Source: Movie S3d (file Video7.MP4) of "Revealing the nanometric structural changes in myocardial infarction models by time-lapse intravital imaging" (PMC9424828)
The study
The authors image the beating left ventricle of living mice through an opening in the chest with a two-photon microscope, to follow cardiomyocyte structure at subcellular scale in healthy and infarcted hearts.

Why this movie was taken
It belongs to the tests of the imaging method. Red is di-2-anepeq, a membrane dye injected into the tail vein that labels the cardiomyocyte outer membrane and T-tubules. Single panel. If it is S3d, a tissue stabilizer rests on the heart and each acquisition is triggered by the ECG, 20 ms after the R peak; the sister movies use 0, 5 and 10 ms. No disease treatment is stated. The printed clock runs from 0 to 23.262 s over 140 frames (about 0.17 s apart on average). Scale bar 20 µm.

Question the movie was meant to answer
How do the position, shape and sharpness of the labelled tissue compare from frame to frame under this acquisition setting?

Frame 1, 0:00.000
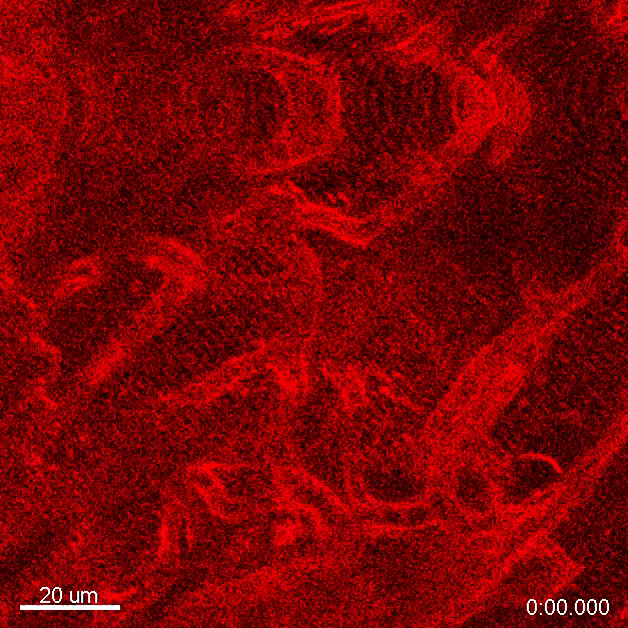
The left ventricular wall of a living mouse is a packed sheet of cardiomyocytes threaded by capillaries. In each beat, the action potential runs along the outer membrane and down the T-tubules, opening calcium channels that trigger calcium release beside the sarcomeres. The cells then shorten and the wall thickens and twists, which moves tissue both within and through the optical plane. Di-2-anepeq marks the membranes that carry this signal; it does not report voltage or calcium here. The movie tests whether the same membranes return to the same place and shape at each acquisition. If it is the 20 ms post-R series, sampling falls around early systole, when force is probably rising.

In this frame the dye has reached the T-tubules: regular cross-stripes about 1.9-2.1 µm apart lie across the cell axis in several cells, close to resting sarcomere length measured in the mouse ventricle in vivo, 1.9-2.15 µm (PMC6126089). The broader stained bands probably combine neighbouring membranes with vessel walls. The early-scanned arches are mirror-symmetric about one scan line and the stripes bend with them, so the tissue probably reversed direction while being scanned. The hooks and rings farther down lie away from that line and could be real capillary loops or obliquely cut cell ends. One frame cannot establish the contraction phase or how repeatable the position is.

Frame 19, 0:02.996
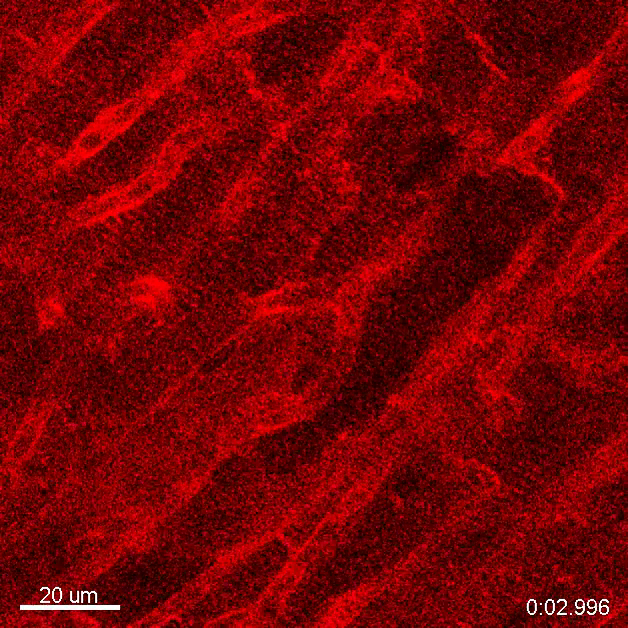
The myocardium slides toward a repeatable layout: long, parallel cardiomyocytes with thin, paired-wall channels between them, probably capillaries. The early arches are gone, as expected for motion during the scan, but the branched border and the rings beside the spindle-shaped channel travel with the tissue during the first half-second or so, so they are probably real vessels or cell ends that fade as depth changes. From 0.5 s the tissue moves about 26 µm, fast at first and then slowly, like a wall recoiling from an earlier displacement.

A second, regular movement rides on this drift: in every third acquisition, once per 0.5 s, the tissue steps about 15 µm sideways as a block and returns in the next. That 2 Hz rhythm fits ventilated breathing, which was also about 2 Hz in another beating-mouse-heart study (PMC6079295), though a three-beat rhythm is possible.

At 2.013 s the tissue in the earlier-scanned part bends sharply while cells below are only carried. The bend is confined to the first lines one acquisition later and gone by 2.326 s, so the wall probably contracted while those lines were scanned. This acquisition came about 20 ms late against the steady 0.167 s cadence, so beat and scan are not perfectly locked. Cross-striations about 2 µm apart show T-tubules in many cells.

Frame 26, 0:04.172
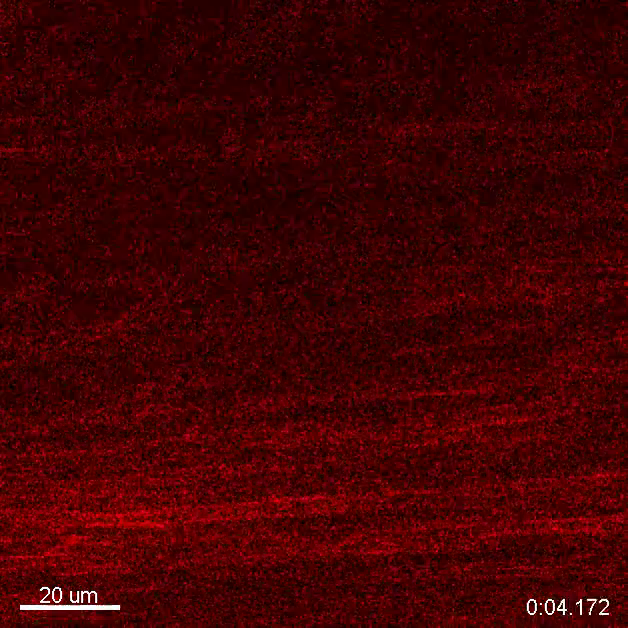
The ventricular wall swings out of the imaged plane at the end of this interval. Until then, the same dark profile and neighbouring channels return to within about 5 µm at 3.326 and 4.003 s, and acquisitions at the same point of the three-acquisition cycle differ by only 1-2 µm, so the slow drift has nearly stopped. The regular sideways step continues at 3.673 s.

Between returns, the cells bend near 3.2, 3.7 and 3.85 s. The two deep bends, at 3.182 and 3.849 s, come in acquisitions stamped about 16-17 ms late, and the shallow one at 3.673 s in one about 7 ms late. This strengthens the idea that contraction meets the scan at varying times.

Within 0.17 s of the last sharp view, the membrane signal dims and only shallow streaks remain, strongest late in the scan. That is too fast for dye washout or cell damage. More likely, the wall moved in depth, weakening the signal, while rapid in-plane motion smeared the oblique membranes. Since the regular 2 Hz step has not dimmed the signal, this is a larger movement, perhaps a gasp or deep inflation. The late brightening may mean labelled tissue was re-entering focus, but full recovery is not yet shown.

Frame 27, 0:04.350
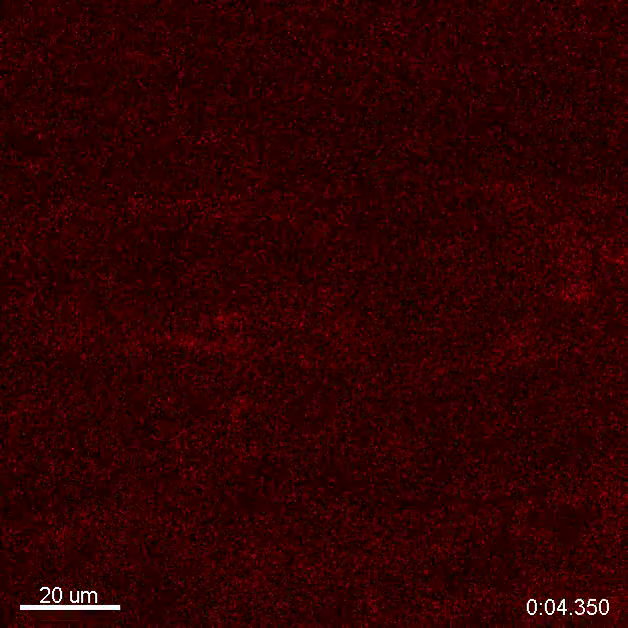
The ventricular wall is still displaced, and even less of its labelled membrane now lies in focus. The late streaks of the previous scan have gone, leaving only faint, diffuse patches with no traceable cell border, channel or cross-striation. The brightening I read as possible re-entry into focus was therefore not the start of a lasting recovery; it may have been tissue sweeping through the plane.

Sideways motion alone should still leave smeared bright membranes, so their near absence favours a shift in depth. The focus may now sit above the heart surface or in deeper, more scattering muscle; the frame cannot say which. Two successive poor acquisitions, 0.18 s apart, fit a gasp or deep inflation better than one contraction, since a mouse beat typically lasts about 0.1-0.2 s, and better than the regular 2 Hz step, which has kept the cells in view. Repeated mistimed beats, or a brief loss of optical contact, remain possible. Nothing here indicates damage to the cells; the test is whether the same cardiomyocytes return.

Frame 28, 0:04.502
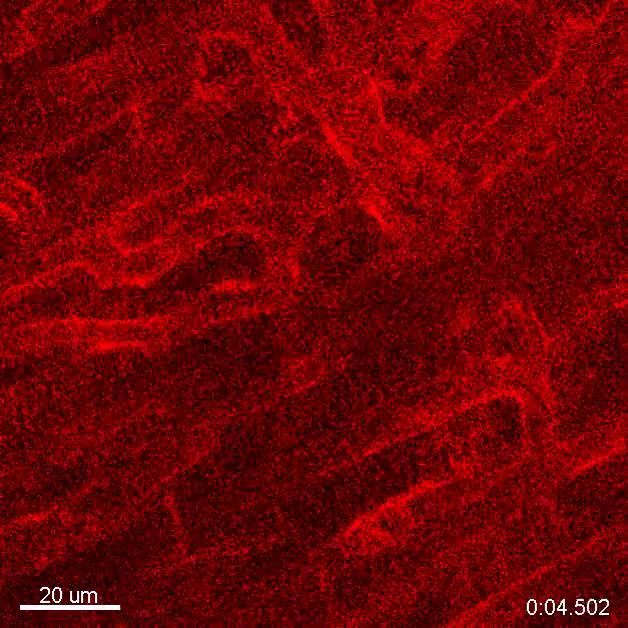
The ventricular wall has swung back into the imaged plane, and stained borders again outline dark cardiomyocytes across the whole field. Recovery within 0.15 s shows that the dye and membranes were intact and supports a brief shift in depth. The two poor acquisitions fall between usable views at 4.003 and 4.502 s, which would suit one gasp or deep inflation; a mistimed beat remains possible.

The wall has not returned to its rest position. Many cells run obliquely in parallel, but a bright band crosses their axis, several borders end in hooks or arches, and I cannot match the earlier dark profile and channels. The focus may be at a different depth, cutting through capillary branches or blunt cell ends. Motion during the scan could also bend borders. Some fairly straight borders share scan lines with hooks, but a moving wall can show both, so shape alone does not decide. T-tubule striations are not clearly resolved, unlike in the resting views, which also fits fast motion or a changed depth.

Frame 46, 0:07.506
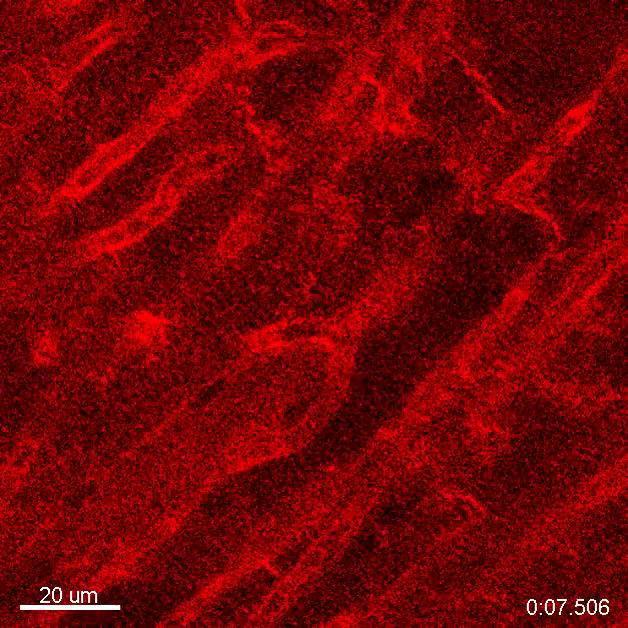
The ventricular wall slides back toward a rest position and slows. From about 5.0 s, a spindle-shaped channel, probably a capillary, and its neighbouring cells move together by nearly 40 µm, more than 30 µm of it before 6.5 s; between 6.506 and 7.013 s they creep about 4 µm and by 7.506 s less than 2 µm more. This repeats the fast-then-slow drift at the start, so a recurring displacement with slow mechanical recovery now seems more likely than one-off settling. The sideways step of about 15 µm continues in every third acquisition, so the slow return and this faster rhythm are separate movements.

Contraction probably still catches some scans. Early-scanned paired rings at 5.013 s and folded borders at 6.023 s have mirror-like halves, as if the tissue reversed direction and the same membranes were scanned twice; both are later gone.

Other curves are anatomical: the blunt, rounded border in mid-field travels with the tissue and persists. So do the small rings beside the spindle-shaped channel during the first second, and the thin, jagged lines across the cell axis, possibly intercalated discs. T-tubule striations about 2 µm apart are again present in many cells.

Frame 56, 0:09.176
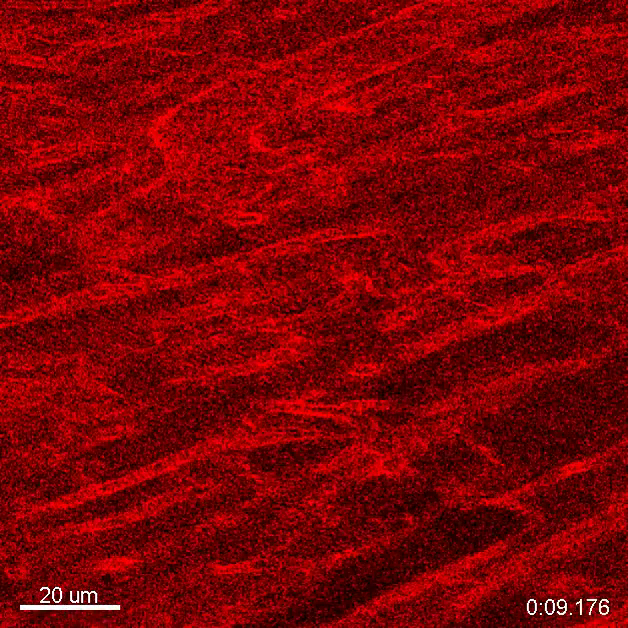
The ventricular wall holds its rest position with a regular interruption, then is thrown out of it again. In two of every three acquisitions from 7.506 to 9.022 s the same cells and channels lie within a few micrometres of each other, apart from some folded early lines. In the third, at 7.683, 8.176 and 8.676 s, the whole block sits about 16 µm to one side, with little bending. The 0.5 s rhythm fits ventilated breathing, or possibly a three-beat cycle. At 8.853 and 9.022 s the early-scanned borders curve, as when a contraction falls within the scan.

The 9.176 s view is a larger excursion. The forked junction beside the dark profile and the paired-wall channel reappear about 55-70 µm away, squeezed to about 40% of their spacing along the slow-scan direction. Cardiomyocytes cannot shorten that much. The channel, scanned first, is displaced about 68 µm and the fork, scanned just after, about 54 µm, so the wall was moving back toward rest during those lines.

It comes about 5 s after the last excursion, suggesting a slow recurring drive, possibly gasps or deep inflations. These squeezed cells have straight borders beside hooks, confirming that a moving wall can show both.

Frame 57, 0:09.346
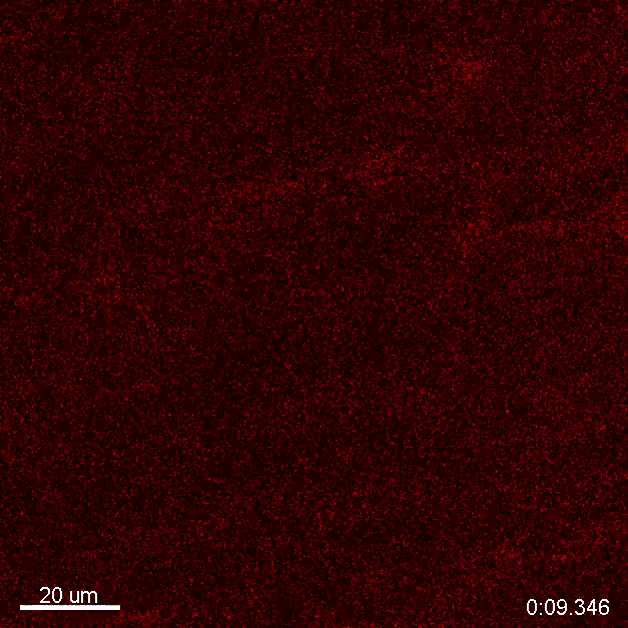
The ventricular wall has left the imaged plane again: within 0.17 s, the dark profile, its forked junction and the paired-wall channel all give way to noise. Only faint, diffuse patches survive, with no traceable membrane. As at 4.350 s, sideways motion alone should leave bright smears, so a depth shift is the likelier cause; dye loss or injury would not act this fast. The frame does not show whether the wall rose or fell.

This dropout comes about 5 s after the first, which strengthens the case for a slow recurring drive, though two events do not prove a rhythm. The 2 Hz step seen throughout probably already reports ordinary ventilation, a rate used in ventilated mice elsewhere (PMC6079295), and it does not take the cells out of view. An occasional gasp or deep inflation therefore fits this dropout better than ordinary breathing slipping in and out of step with the acquisitions.

The squeezed cells at 9.176 s were moving toward rest while they were scanned, so the wall must have swung away again, or the movement was oscillating. Whether the same cells return is not yet shown.

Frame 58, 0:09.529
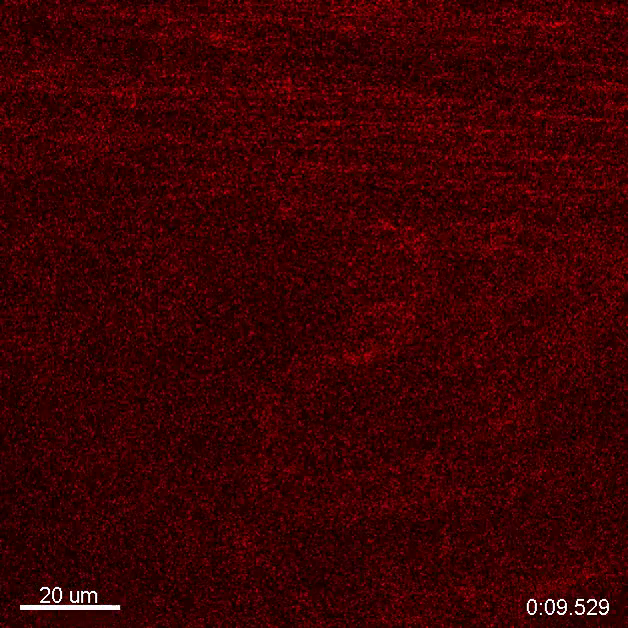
The ventricular wall is still out of the imaged plane, so this second excursion, like the first, spans at least two successive acquisitions. A displacement lasting about 0.18 s or more fits a gasp or lung inflation better than a single contraction, although two mistimed beats could look alike.

The wall is not motionless while displaced. The first third or so of the scan carries slightly more membrane signal, drawn into fine streaks along the scan lines, whereas the later lines hold only soft, diffuse patches. Labelled tissue probably swept past quickly near the focus, perhaps with a heartbeat riding on the slower displacement, and then moved away or slowed out of focus. The streaks are weak, so this remains a guess.

No cardiomyocyte border, channel or T-tubule striation can be traced, so the frame reveals neither the direction of the depth shift nor any recovery. As at 4.172 s, this faint brightening alone should not be read as re-entry.

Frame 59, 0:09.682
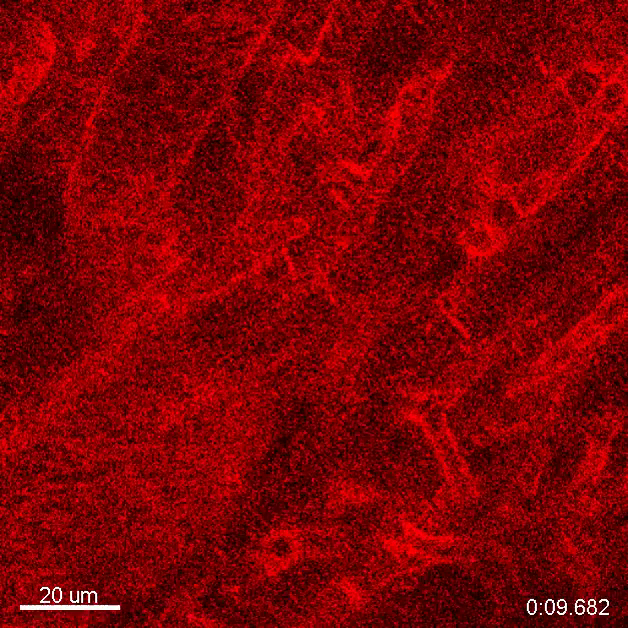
The ventricular wall has swung back into the imaged plane, and stained membranes again outline dark cardiomyocytes running obliquely and largely in parallel. Recovery within 0.15 s again argues against dye loss or injury. Both excursions contain two successive poor acquisitions, and their recoveries come 5.18 s apart. This strengthens the case for a slow, repeatable drive, probably a gasp or deep inflation added to the regular 2 Hz step, over chance mistimed beats.

The wall is not yet at rest, as I cannot match the earlier dark profile, forked junction or spindle-shaped channel. Many borders are broad and hazy, and rings about 7-8 µm across with dark centres sit between cells, while a short paired-wall channel crosses the cell axis. These fit capillaries cut across and a connecting branch, so the focus may lie at a different depth. Scan-time motion can also close borders into rings, as it probably did at 5.013 s, so they need to persist to count as vessels. Cross-striations are weaker than at rest, with only traces of the 2 µm pattern left.

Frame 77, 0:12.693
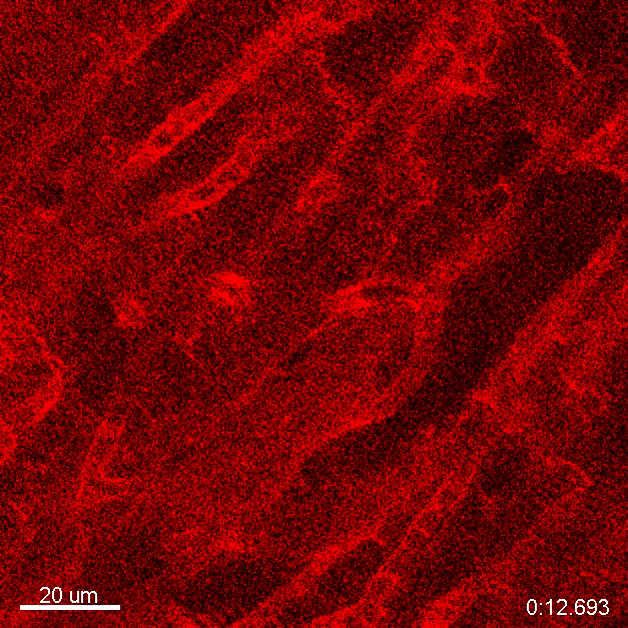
The ventricular wall slides back toward rest, slowing steadily. A blunt, rounded border with a bright cap, probably the one that travelled at 5-7.5 s, moves with its neighbouring cells and channels by about 35 µm from 10.194 s, over half of this by about 10.7 s and only about 2 µm over the last half second. This third fast-then-slow return suggests that each excursion strains the wall and its supports, which then creep back viscoelastically. The 16 µm sideways step continues in every third acquisition, 11.186 and 12.693 s among them.

Depth probably settles too: a small elongated profile between cells, perhaps a capillary, fades as the sliding slows. At 9.846 s, T-tubule striations about 2 µm apart are the clearest so far, and small rings 7-8 µm across lie between striated cells. They cannot be matched one to one with the 9.682 s rings, but they favour capillaries cut across at this depth.

Contraction still catches some scans. Channels fold into mirror-like arcs and nested rings at 10.194, 10.530 and 10.696 s, and again in the earliest lines at 11.693 s, yet lie straight at 11.186, 12.186 and 12.693 s, so beat and scan remain imperfectly locked.

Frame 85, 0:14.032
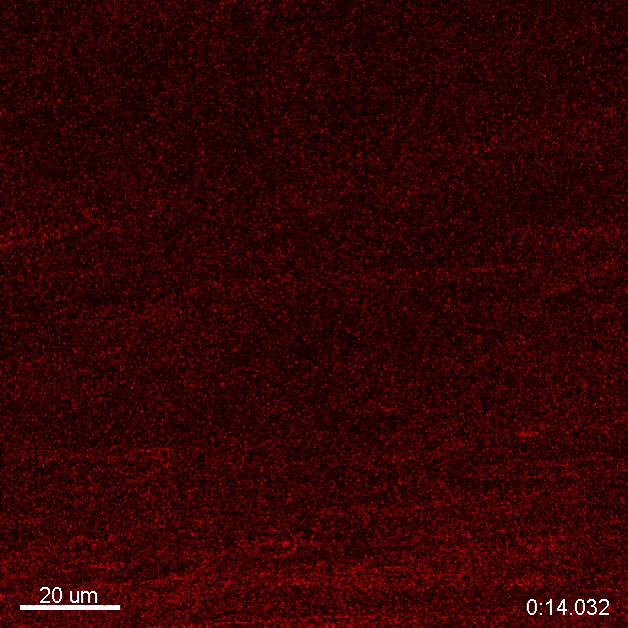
The ventricular wall has swung out of the imaged plane a third time, within 0.16 s of a view in which most cells lay normally. No cell border survives, only faint streaks along the last scan lines, as at 4.172 s, so a depth shift with fast sweeping motion remains likeliest. First lost views now come 5.2 and 4.7 s apart, strengthening the case for a recurring drive, probably gasps or deep inflations, though not a strict clock.

Before this, the wall kept stepping between two positions about 17 µm apart. It stood at one for two acquisitions and at the other for the third (12.693, 13.196 and 13.702 s), exactly as it has since the movie began, so the step does not announce the excursion. Its steady 0.5 s period suits ventilated breathing.

The contraction fold deepens scan by scan: at 13.532 s it touches only the first lines, at 13.702 s it reaches farther and at 13.873 s it turns early-scanned channels into nested rings, while cells below stay straight. This fits the beat slipping progressively against the acquisition.

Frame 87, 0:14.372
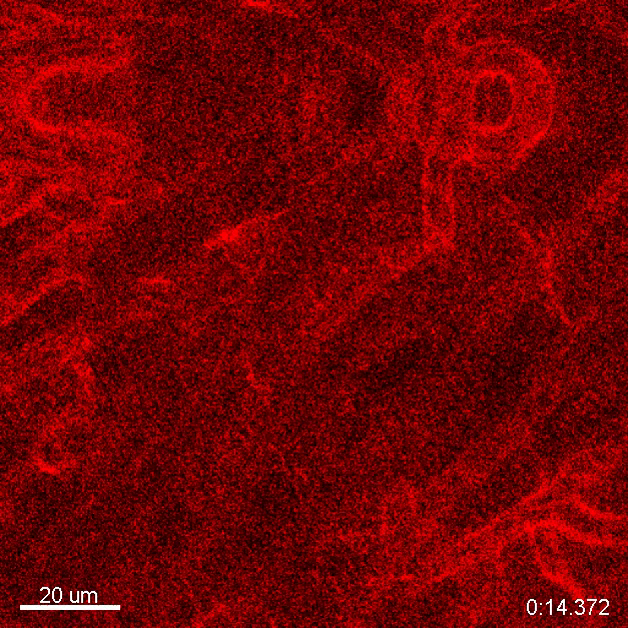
The ventricular wall has swung back into the imaged plane after a third excursion. It was still out at 14.211 s, with only a faint oblique streak late in the scan, yet bright membranes return 0.16 s later. All three excursions span two lost acquisitions and recover about 0.33-0.34 s after the first lost view. Such similar durations favour one recurring mechanical drive, probably a gasp or deep inflation, over chance mistimed beats.

The recovering wall is probably also beating. The nested rings and the C-shaped border far to their side are mirror-symmetric about nearly the same scan line, as expected if the whole tissue reversed direction and its membranes were scanned twice. Below the rings, a paired-wall channel runs straight along the slow-scan direction, then turns onto the oblique cell axis, as if motion eased. These rings are therefore probably made by motion, unlike the unfolded ones at 9.846 s.

I cannot match these borders with the earlier landmarks, so depth or position is still far from rest, and the T-tubule striations that mark resting views are weak.

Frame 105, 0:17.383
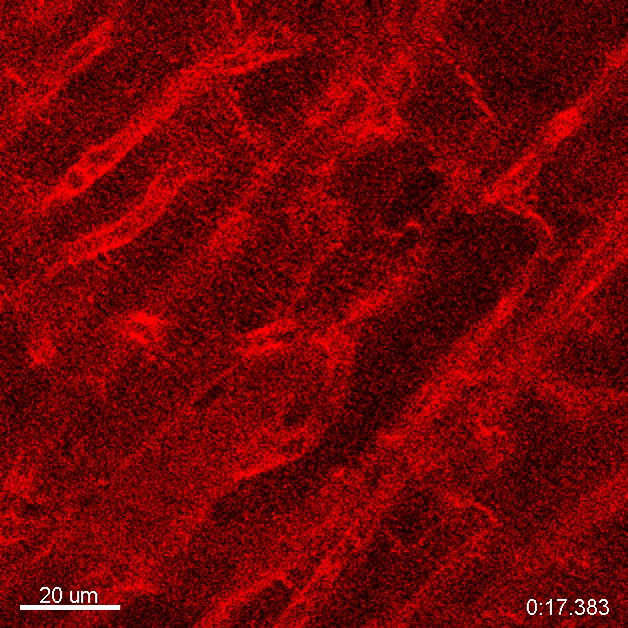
The ventricular wall creeps back to rest for a fourth time. After the third excursion, the forked junction, the large dark profile and the bright-capped blunt border travel together by about 35 µm from 14.872 s, about half of it in the first half second and only about 2 µm in the last, with the 15-16 µm sideways step still in every third acquisition. The repeated path favours elastic recoil after one recurring drive.

Depth appears to settle too: the dark profile widens, while the cap and a small elongated profile between cells fade, as before at 12.7 s. Beside the fork, rings about 7 µm across move with the tissue through different scan lines, then give way by 16.382 s to one smooth curved border. They are probably blunt cell ends or capillaries cut at another depth.

A thin jagged line across the cell axis also travels along and persists, supporting an intercalated disc; a membrane stain shows these discs in the living mouse ventricle (PMC7153594). Contraction still meets some scans. At 15.726 s, in the acquisition latest against the cadence, the fold bends most of the field, and by 15.866 s the cells are straight. Early-scanned channels fold again at 16.382 s and are straight by 16.876 s.

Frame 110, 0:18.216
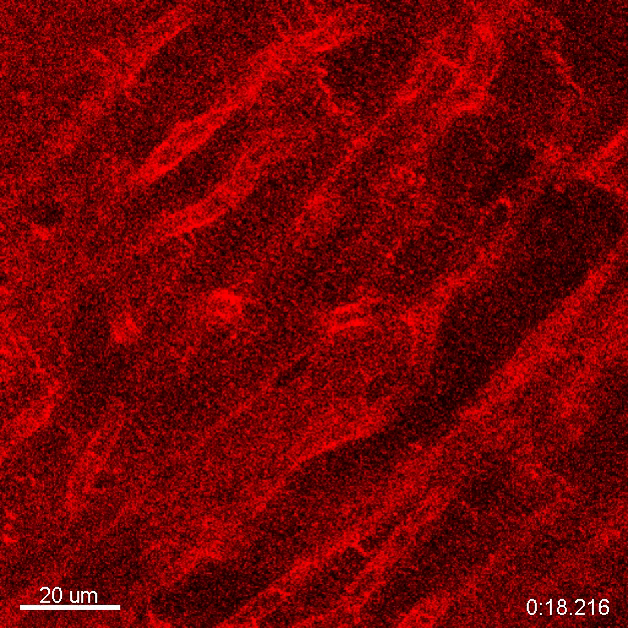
The ventricular wall is caught in contraction during two scans, returns to rest, then makes its regular sideways step. At 17.556 s only the early-scanned channels fold; at 17.732 s the fold reaches mid-scan, bending the large dark profile, and the less bent cells below sit about 12 µm to one side, because this scan also falls on the step. By 17.876 s the same borders are straight and back in place, as they are at 18.046 s. The two folded acquisitions are stamped about 14 and 21 ms late against the cadence, and the later one folds deeper. That fits a beat slipping against the acquisition rather than held at a fixed delay.

At 18.216 s the dark profile, channels and bright cap have all moved about 17 µm with little change in spacing, so the cells were carried rather than visibly shortened. A small hooked border beside the dark profile now looks like a ring about 5 µm across, perhaps from a slight depth change. This step falls exactly where the three-acquisition rhythm puts it. It is therefore probably an ordinary ventilated breath, or part of a three-beat cycle, and not a warning of another excursion.

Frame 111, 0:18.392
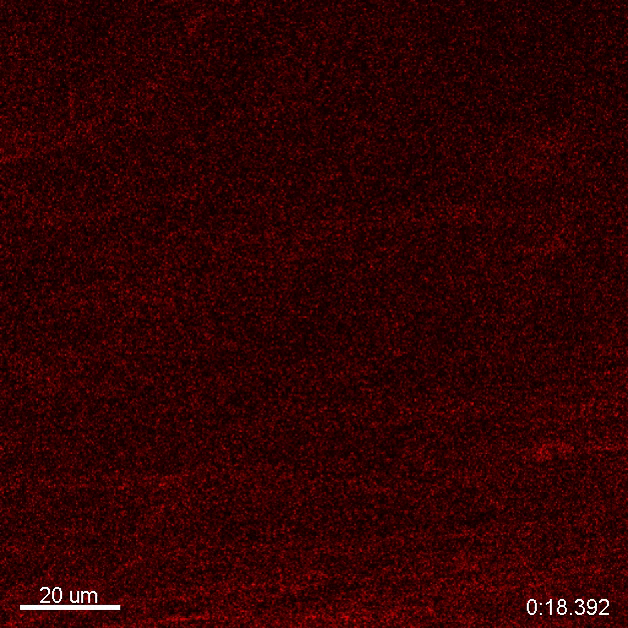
The ventricular wall has swung out of the imaged plane a fourth time, within 0.18 s of a view in which the dark profile and its neighbouring channels were intact and merely shifted. No border, channel or striation survives. Only weak smears remain, strongest in the last scan lines, as at 4.172 and 14.032 s, so a depth shift with fast sweeping motion still fits best. That late brightening did not mean lasting re-entry before and should not be read so here.

The loss follows a sideways step, but such steps have come every 0.5 s through the whole movie, nearly always without a dropout, so the order is coincidence rather than cause. The excursions also begin at different points of this three-acquisition cycle. The 2 Hz rhythm and the large excursions are therefore probably separate movements.

First lost views now come 5.2, 4.7 and 4.4 s apart. The spread exceeds the sampling error, which suits irregular gasps or deep inflations better than a fixed clock.

